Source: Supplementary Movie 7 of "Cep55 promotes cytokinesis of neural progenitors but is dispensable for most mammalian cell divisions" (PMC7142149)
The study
The authors ask how far Cep55 and the ESCRT-III membrane-remodelling complex are needed for abscission, the final separation of daughter cells, in mouse tissues and cultured mouse cells. They compare cells with and without Cep55.

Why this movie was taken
ESCRT-III may be present only briefly, so fixed cells could miss it; living cells were filmed instead. This is a control: immortalized tail tip fibroblasts from a Cep55+/+ mouse, not on poly-L-lysine. Green is Chmp4B-EGFP, a tagged mouse ESCRT-III subunit; magenta is SiR-tubulin, which labels microtubules, including those of the intercellular bridge between daughter cells. Single panel, widefield fluorescence, 40x objective. Z-stacks (9 planes, 1 µm steps) were taken every 3 min; how they were combined for the movie is not stated. The printed clock runs from 0 to 177 min. Scale bar 10 µm. The authors added an arrow; some frames are repeats, so follow the clock.

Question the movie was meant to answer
Where is Chmp4B-EGFP in a dividing control fibroblast, and does its location change over the course of division?

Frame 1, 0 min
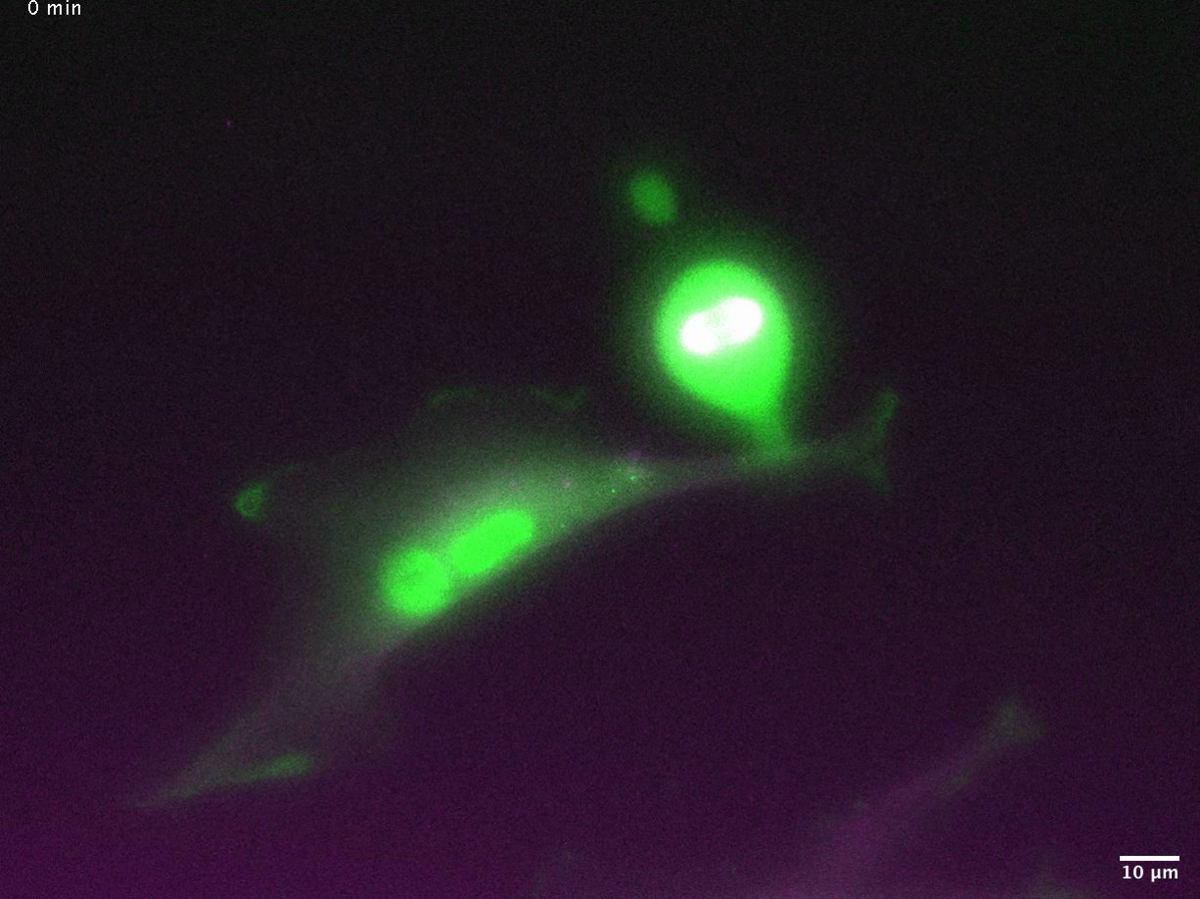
The rounded fibroblast is in mitosis, probably metaphase or early anaphase, with its Chmp4B-EGFP still spread through the cytoplasm. SiR-tubulin marks a compact spindle about 14 µm long, its two dense halves separated by a paler middle where the unlabelled chromosomes probably lie. Chmp4B shows no discrete focus, although the signal is saturated over the spindle, so enrichment there can't be judged. Rounding makes the cell thick, which partly explains its brightness, and a stalk still ties it to the substrate or its neighbour.

The spread neighbour is not in mitosis. It holds two smooth Chmp4B-rich bodies, most likely nuclei, so it may be binucleate, plus a few small cytoplasmic puncta that could be endosomes or tagged-protein aggregates.

After chromosomes separate, a contractile ring pinches the cell until the daughters share only a microtubule-filled bridge with a dense midbody at its centre. In other cultured cells, Cep55 at the midbody helps recruit ESCRT-III through ALIX and TSG101; Chmp4B then polymerizes on the bridge membrane, which narrows and is cut as VPS4 remodels the filaments. This Cep55-positive control asks whether, and for how long, the diffuse Chmp4B gathers at that bridge, which does not yet exist.

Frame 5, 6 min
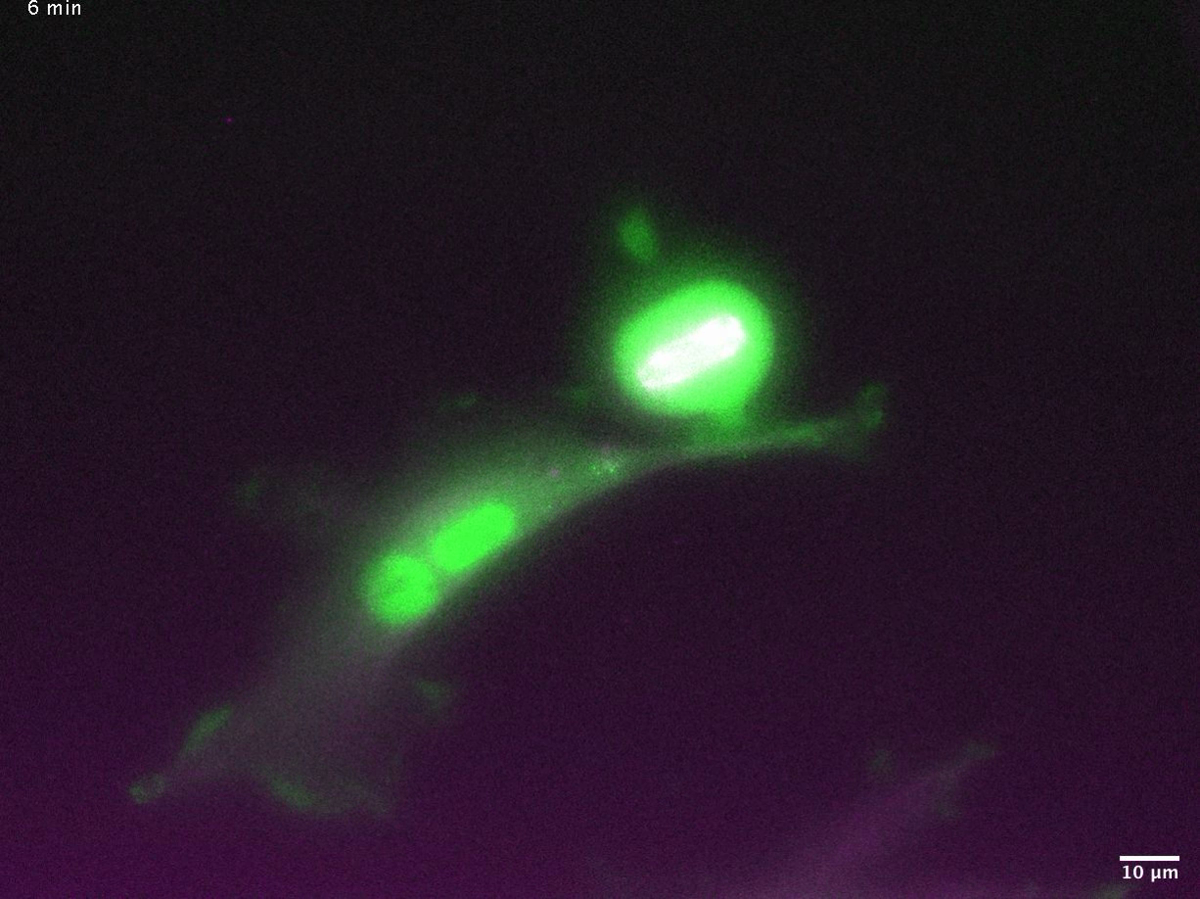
The cell has entered anaphase and is driving its spindle poles apart. The spindle kept its metaphase length and paler middle through 3 min, then lengthened to about 20 µm by 6 min, so the earlier "metaphase or early anaphase" can now be read as metaphase. SiR-tubulin now runs almost continuously between the poles, as expected if the unlabelled chromosomes have left the equator and overlapping microtubules remain between them. In other animal cells, motors slide these microtubules apart and cortical dynein pulls on the poles; gaining 5–6 µm within 3 min fits that. The cell body has stretched along the same axis and its stalk has shortened, but no furrow is visible yet.

Chmp4B-EGFP stays spread through the cytoplasm, with no focus at the equator. This fits ESCRT-III acting only once a bridge exists, although saturation could hide weak recruitment near the spindle, including at reforming nuclear envelopes.

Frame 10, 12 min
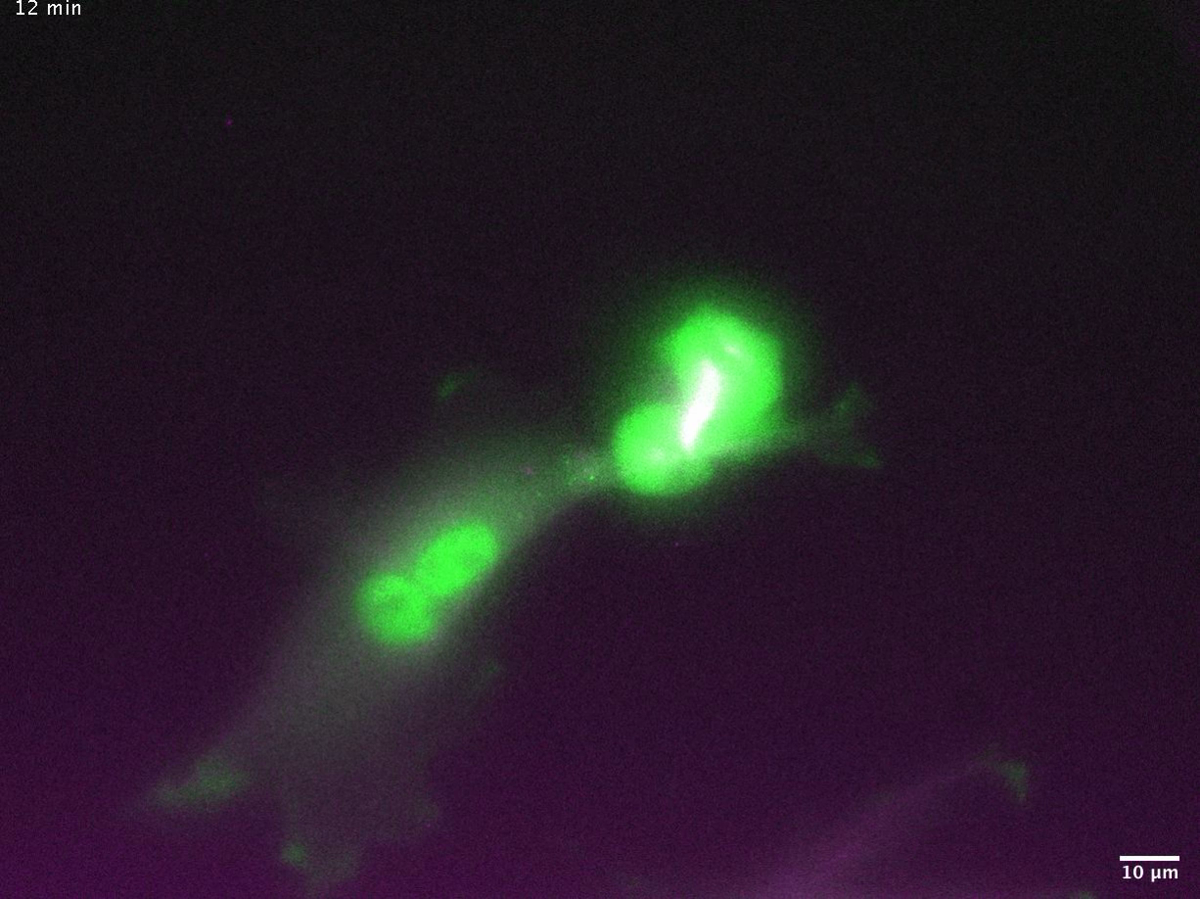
The cell has begun cytokinesis: its cortex ingressed over about 6 min and now splits the body into two rounded lobes. The furrow was a shallow notch at 9 min, clearest on the side away from the neighbour, and deep by 12 min. In other animal cells, the midzone and astral microtubules activate RhoA at the equator, and an actomyosin ring draws the membrane in.

The spindle is being remodelled at the same time. Its pole-to-pole microtubule mass has given way to a dense midzone bundle about 14–15 µm long, which became narrower as the furrow deepened. Small tubulin-bright spots in the daughters are probably the poles. Kinetochore fibres have probably disassembled while the furrow gathers the remaining antiparallel microtubules into the future bridge. The bundle also turned with the dividing cell, so tilt may contribute to its apparent shortening.

Chmp4B-EGFP fills both daughters without a separate focus. Overlap with the bright bundle could hide weak recruitment, but a thin bridge has not yet formed.

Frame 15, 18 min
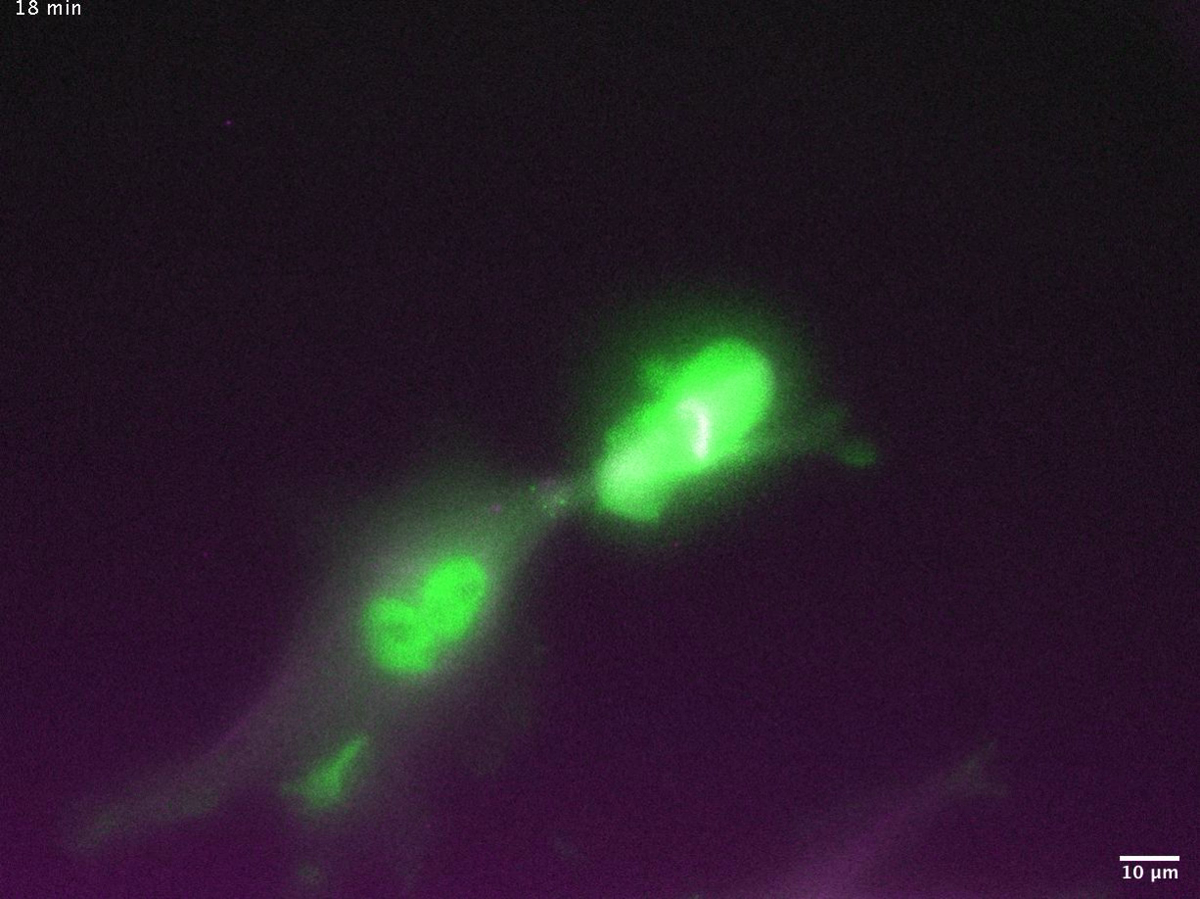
The dividing cell is compacting its midzone into what is probably an early intercellular bridge, while its daughters change shape around it. The straight tubulin bundle kinks by 15 min, and by 18 min it is a thinner, dimmer arc about 10 µm long. Further ring constriction and loss of microtubules outside the central overlap would explain the thinning, and daughters shifting against each other could bend it. Tilt could also shorten it.

SiR-tubulin has become more diffuse in the daughters, especially the one nearer the neighbour, probably because they are rebuilding interphase microtubule arrays. A bleb-like bulge appears beside the furrow at 15 min and shrinks by 18 min, as when cortical tension pushes cytoplasm through weak cortex. The cleft is now harder to see. The daughters may be pressed together or overlapping, but this view alone cannot exclude partial furrow regression.

Chmp4B-EGFP remains spread through both daughters, with no focus distinguishable on the bundle. Separately, the neighbour is pulling in part of its lower margin and extending a process beside it.

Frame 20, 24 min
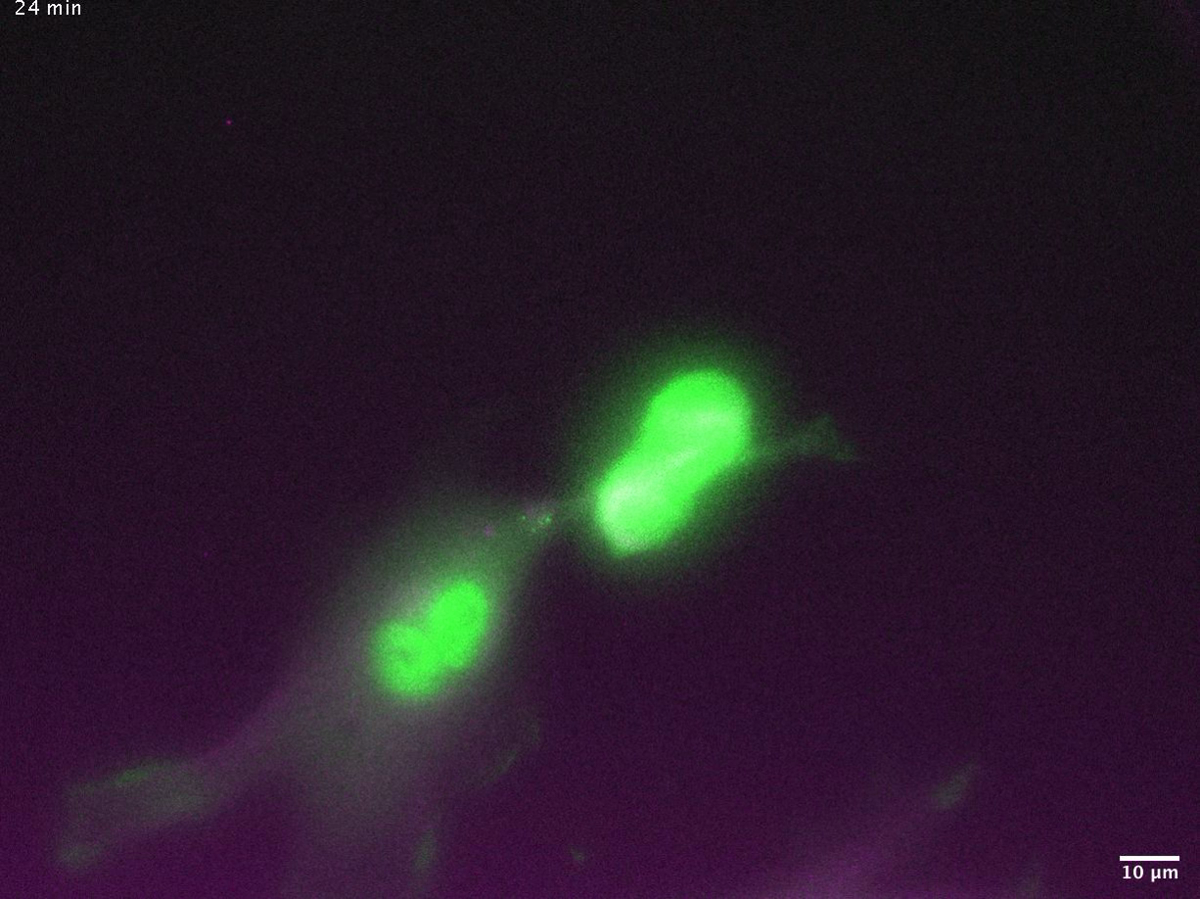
The daughters are still closely apposed and shifting around their shared midzone, so the early bridge has probably rotated or been covered rather than taken apart. The sharp tubulin arc is gone by 21 min, and by 24 min only a faint oblique streak crosses the region between the lobes. In other cultured cells, bridge microtubules usually last an hour or more, which makes tilt, defocus or masking by bright cytoplasm likelier than disassembly, though some microtubule loss is possible.

SiR-tubulin is strongest in the daughter nearer the neighbour, perhaps a regrowing array around its centrosome. This daughter bulges toward the neighbour at 21 min and smooths by 24 min, consistent with continuing blebbing. A broad waist is clearer again, favouring two overlapping daughters over furrow regression without excluding it.

Chmp4B-EGFP remains throughout both daughters, with no distinguishable focus. The neighbour's bright lower process has faded as its margin flattened into thin, spread protrusions, probably lamellae.

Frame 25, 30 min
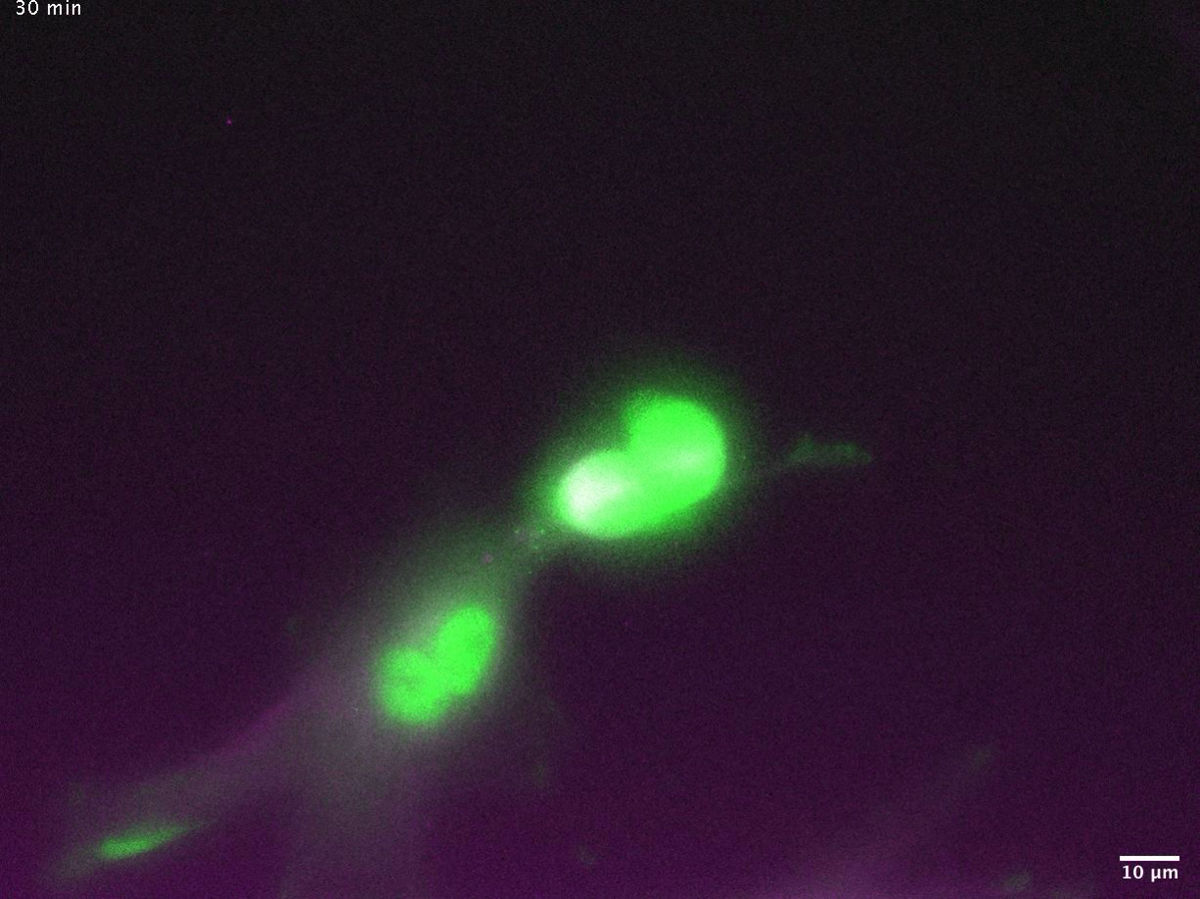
The daughters are pivoting around their shared junction and have shifted several micrometres toward the neighbour, without visibly spreading or separating. The cleft sharpens by 27 min and notches one side deeply by 30 min, while the opposite side looks smooth. Two rounded daughters rolling against each other explains this better than furrow regression, though a cytoplasmic connection could still be hidden.

SiR-tubulin brightens in the daughter nearer the neighbour and tapers toward the junction, with a weaker patch in its sister. Both are probably rebuilding interphase arrays around their centrosomes; a thicker or better-focused near daughter could exaggerate the difference. The bridge itself cannot be resolved.

Chmp4B-EGFP still fills both daughters with no distinguishable focus, so recruitment is not evident at about 20 min after furrowing began. The far-side process thins as the pair moves away, suggesting a stretched adhesive tether. The neighbour's distal lamella narrows into a bright strip, probably by folding or partial retraction.

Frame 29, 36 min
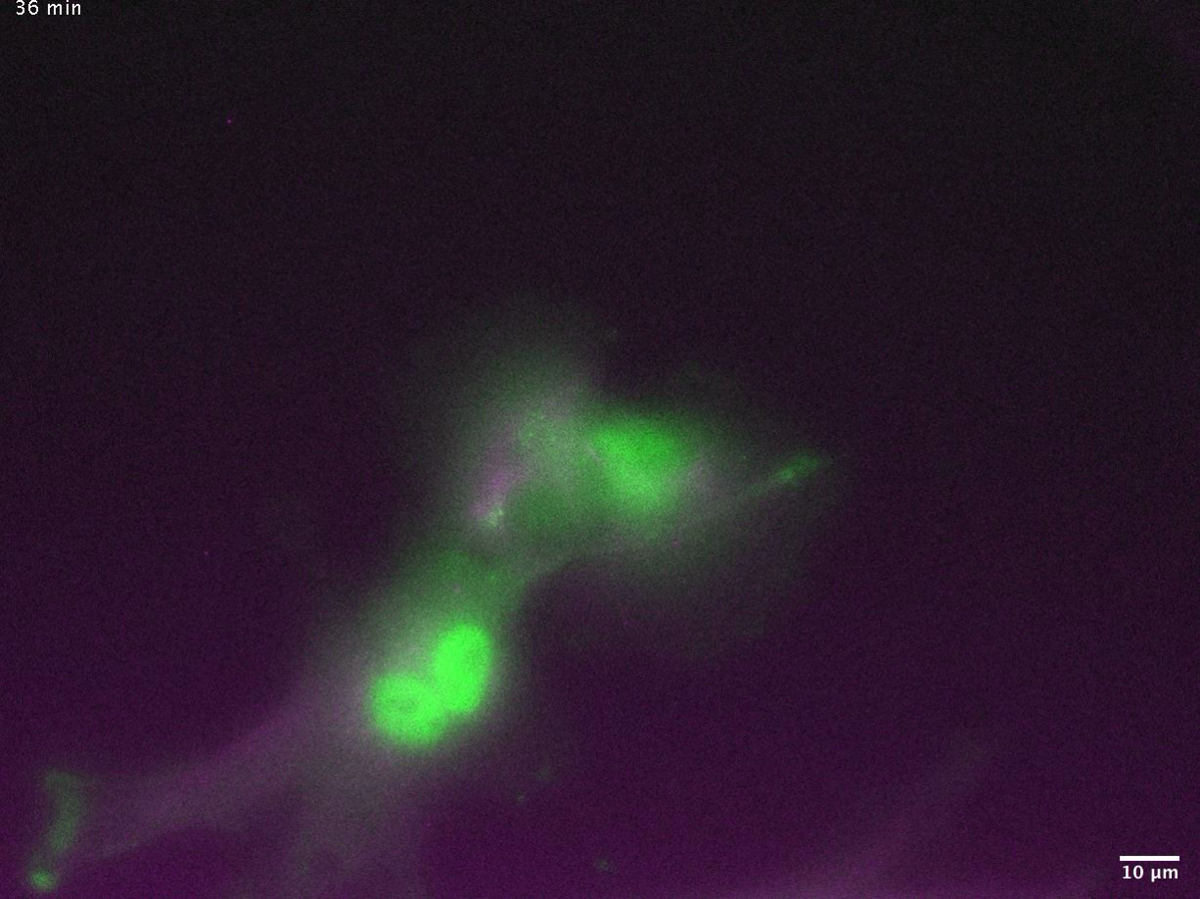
The daughters are leaving mitotic rounding and respreading, the near one first. It flattens abruptly by 33 min while its sister stays rounded; by 36 min the sister is flattening too, extending along the far-side tether, which probably served as an adhesive track. In other cells, falling Cdk1 activity lets cortical tension relax and integrin adhesions rebuild. Chmp4B-EGFP dims as the cells thin, so this need not mean protein loss.

SiR-tubulin forms an elongated patch on the near daughter's neighbour-facing side, probably a centrosomal array. A faint tubulin streak about 4–5 µm long now lies between the daughters, possibly the bridge; two distinct territories further weaken the case for furrow regression.

Chmp4B shows no clear focus on that streak, a more informative negative now that saturation has eased. The puncta beside the tubulin patch resemble those already near the neighbour contact at 30 min, so they are probably endosomes or aggregates rather than midbody recruitment.

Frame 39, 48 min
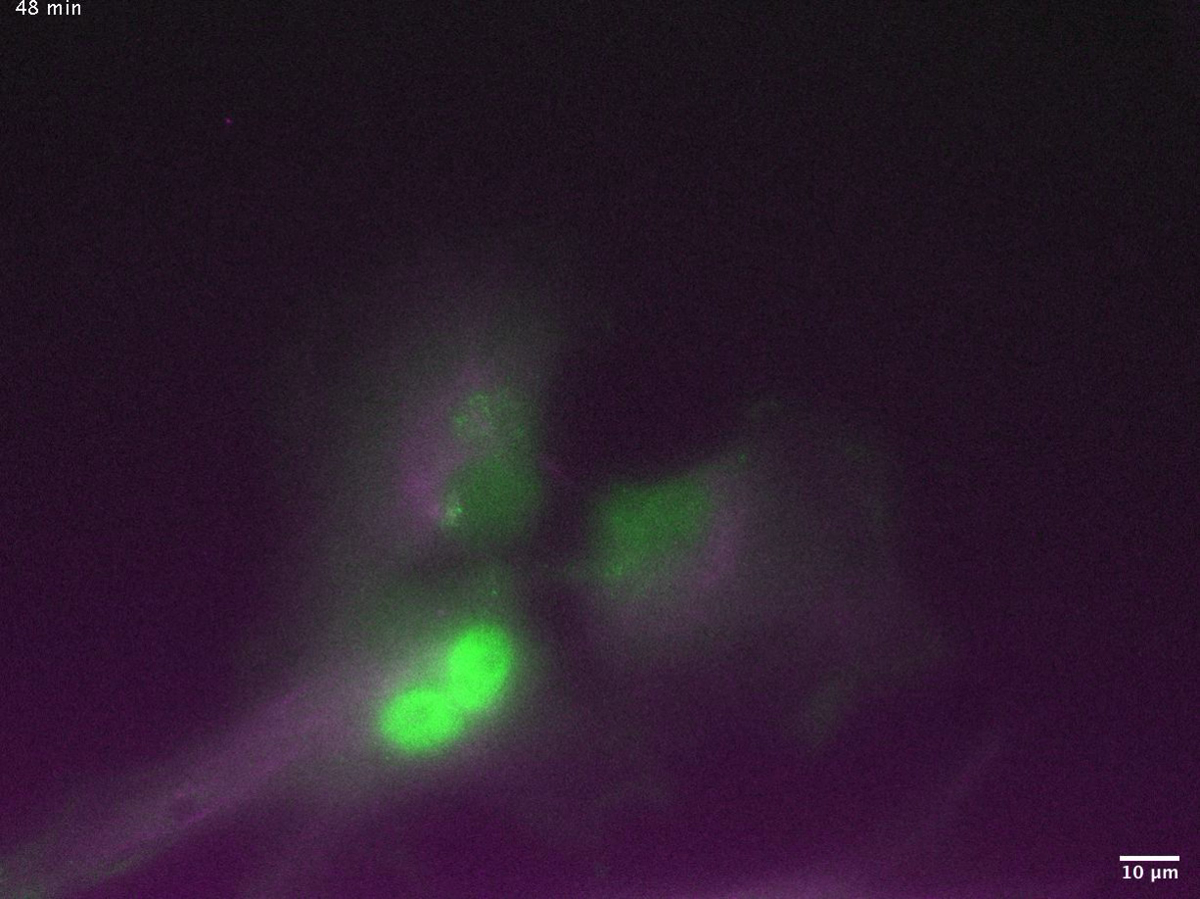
The daughters are spreading apart, exposing their intercellular bridge as a thin SiR-tubulin streak about 5–6 µm long in the cleft. It appears beside the near daughter by 39 min and persists through 48 min, so the two are very probably still connected and the early bridge was hidden rather than dismantled. The far daughter flattens fastest by 39 min, then extends a broad lamella away from its sister while its tether merges into the spread margin. This outward crawling probably pulls the bridge into view, and the near daughter also thins away from the neighbour.

Chmp4B-EGFP forms no distinct focus on the bridge about 40 min after furrowing began, although weak or out-of-focus recruitment could be missed. A Chmp4B-rich patch beside the bridge at 39 min is not sustained and looks like local thick cytoplasm. Smooth Chmp4B-filled areas in both daughters are probably reformed nuclei, flanked by tubulin arrays on their sides away from the bridge. The puncta from the neighbour contact stay paired with a compact SiR-tubulin patch at the near daughter's nuclear edge. A similar pair lay at that contact before respreading, so this may be a carried-over body, such as an older midbody remnant, as easily as this cell's endosomes.

